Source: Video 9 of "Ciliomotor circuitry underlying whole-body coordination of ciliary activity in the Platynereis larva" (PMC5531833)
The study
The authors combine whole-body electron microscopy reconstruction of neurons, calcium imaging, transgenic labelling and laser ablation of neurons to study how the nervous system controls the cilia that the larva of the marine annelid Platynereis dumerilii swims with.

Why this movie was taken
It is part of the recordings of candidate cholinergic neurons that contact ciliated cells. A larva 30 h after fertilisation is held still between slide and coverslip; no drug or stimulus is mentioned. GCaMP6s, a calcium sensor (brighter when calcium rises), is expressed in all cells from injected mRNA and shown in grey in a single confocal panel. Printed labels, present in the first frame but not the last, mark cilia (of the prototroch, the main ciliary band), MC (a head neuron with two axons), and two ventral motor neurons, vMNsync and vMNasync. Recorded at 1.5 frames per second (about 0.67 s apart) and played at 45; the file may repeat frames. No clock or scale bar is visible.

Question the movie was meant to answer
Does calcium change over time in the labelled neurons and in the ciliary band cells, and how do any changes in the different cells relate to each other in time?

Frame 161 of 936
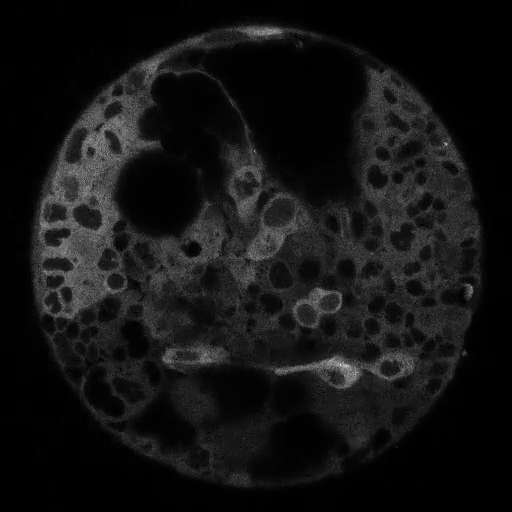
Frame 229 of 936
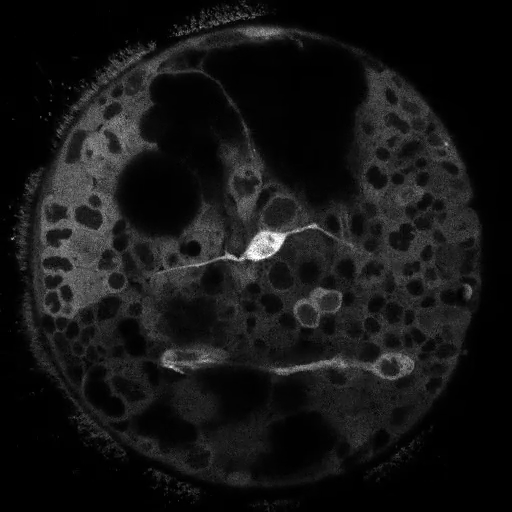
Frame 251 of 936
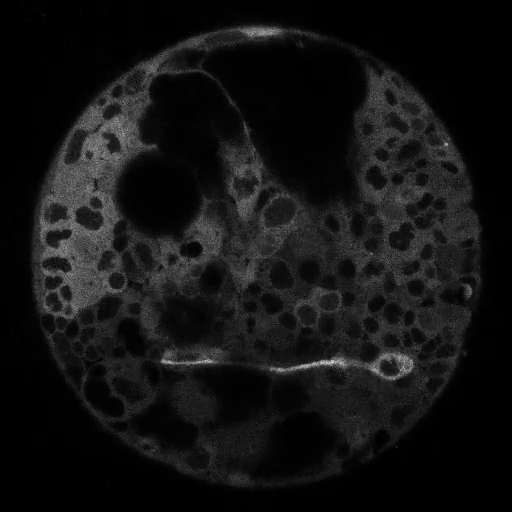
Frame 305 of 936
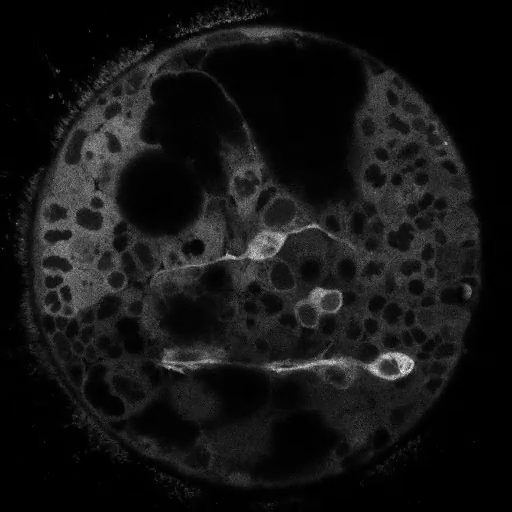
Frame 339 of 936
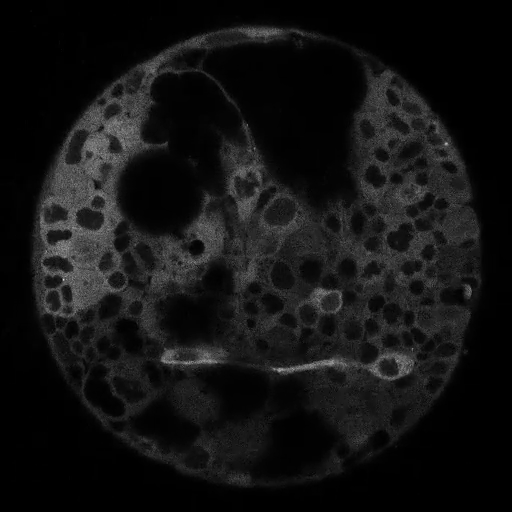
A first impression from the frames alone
Neurites of the vMNsync system may light before the vMNsync soma, so its lag behind MC may be partly somatic. At frame 229 the short hooked process by the opposite soma is lit while the vMNsync soma is still dark. At frame 305 a separate fine strand and the hook are visible while the vMNsync soma is only outlined. The hook also shows at frames 1, 107, 145 and 241, all during MC bouts. It is absent or weak when MC is silent (27, 54, 125, 187, 214). If these neurites belong to vMNsync, its axon would lead its soma as MC's does. The roughly 3 s lag, measured on somata, would then overstate the delay, and the argument that vMNsync comes too late to brake vMNasync would weaken. They could instead belong to an unseen contralateral partner or to another MC-synchronous cell.

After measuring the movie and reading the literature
A nerve process fires before its possible cell body
In one marine worm larva a fine nerve process in the head lit together with the neuron thought to stop the cilia, before a motor neuron body in 7 of 7 bouts, but the movie cannot show that the process belongs to that motor neuron.

The question is whether the ventral motor neuron vMNsync becomes active earlier in its fibres than its cell body suggests. The test that would settle it, tracing the left-hand hook to its cell, cannot be run: the middle of the commissure is out of plane.

What is seen. When the larva arrests its cilia, the hook lights with MC's axons in 7 of 7 measurable bouts (r 0.90; best circular-shift control 0.25). It precedes the MC soma by about 2 s and the vMNsync soma by 0.1 to 7.1 s, median 2.3. No shift or focus change large enough to explain this was found, though two nearby patches could not be registered. It flickers weakly without MC, and after about frame 335 it has left the plane.

The fine strand at frame 305 appears in 1 bout only, with an unusually bright vMNasync, and is missing when the vMNsync soma is brightest. It should not be counted as a vMNsync fibre.

Ownership. Against vMNsync: hook size follows MC rather than the vMNsync soma, filtering the hook predicts 31% of the soma trace against 94% for MC axon to MC soma, and in bout 560-584 vMNsync's probable strand led its soma by only 0.4 s while MC axons led by 2.6 s. For it: these neurons cross in this commissure, and in 1 bout half-rises run in order from hook to soma over about 7 s. In that bout the strand peaks at frame 235, which no mix of hook and soma reproduces; this argues against pure overlap, but equally against a simple copy of the hook. I give vMNsync 0.35.

What survives is smaller. The segment attached to the vMNsync soma rises before the soma in 17 of 17 bouts, median about 0.5 s; an off-neurite rim leads in 8 of 17. MC axons precede their soma in 16 of 17. Single leads are below the sampling step, so only their consistency counts. Soma timing therefore overstates delay by a fraction of a second. The MC to vMNsync soma lag is not a constant 3 s but -0.7 to 5.9 s, median about 1.6. This weakens timing arguments about vMNsync braking vMNasync, whoever owns the hook; braking itself was not tested.

The paper maps correlated commissural strands (Fig 7C) without timing; Figs 6, 8 and 9 add none. No other opened movie shows the cells. One larva, one plane.

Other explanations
1. vMNsync distal crossing axon, soma reached late (0.35): evidence above; a centripetal sequence in 1 bout, not cleanly measurable in the other 6.
2. Larva or focus shift during arrests (0.05): right-hand tissue shifts 0.05 px or less and its similarity is unchanged (0.9429 vs 0.9429); patch below the hook 0.9744 vs 0.9747. Against this clearance: one ventral-left patch fell from 0.958 to 0.926, but it reaches the edge and cilia; patches above and left of the hook are too featureless to register, though their similarity did not fall in bouts (0.758 vs 0.719; 0.885 vs 0.869).
3. Spill-over from vMNasync process or left soma (0.03): weak or negative correlation, separate position.
4. Branch of MC (0.02): same timing, but MC axons run to the prototroch ring nerve and no link is visible.
5. Upper strand: vMNasync branch or another cell favoured over vMNsync, from 1 event, so weakly held.
6. Initial-segment lead as mixing with a hook-like fibre: a hook-plus-soma mix fits it well in bout 218-246 (R2 0.97, hook weight 0.27), so mixing may add to the lead; but the lead persists in bouts where MC does not lead.

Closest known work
Nearest: PMC5531833 (source, opened): same cells, synchrony, correlated commissural strands in Fig 7C. Left as new: the subcellular order within bouts (attached process before soma, 17/17 in one larva) and the variable soma lag.
PMC4182423, Tosches 2014 (opened, passages): a ventral cholinergic neuron with contralateral prototroch projection through the ventral commissure and rhythmic GCaMP6s peaks; no neurite-soma onset comparison or MC in the passages read.
PMC12387772 (opened, passages): vMNs decussate and get direct sensory and central input; anatomy only.
PMC7017327 (opened, passages): MC circuit review, no neurite timing there.
PMC6821494 (search listing only, not opened): local versus whole-cell dendritic calcium in mouse, general parallel.

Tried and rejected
Drift, spill-over and duplicated frames as causes. First MC axon region missed the axon; redrawn from a bout-minus-rest image. Hook to vMNsync soma low-pass model: poor. Profile unmixing of the lower strand: usable in 218-246, partly in 80-112, fails in 132-162 and 296-318. Lower-strand leads of 4-10 s in late bouts (398, 488, 626, 704) discarded: amplitudes 7-15 levels for the far part, and 9-35 for the near part, with vMNasync overlap. Right and left-lower soma rims gave inconsistent leads (3/7 and 5/7), the right rim being contaminated (r 0.81). MC axon-before-soma fails in 1 of 17 bouts (840-852, weak).

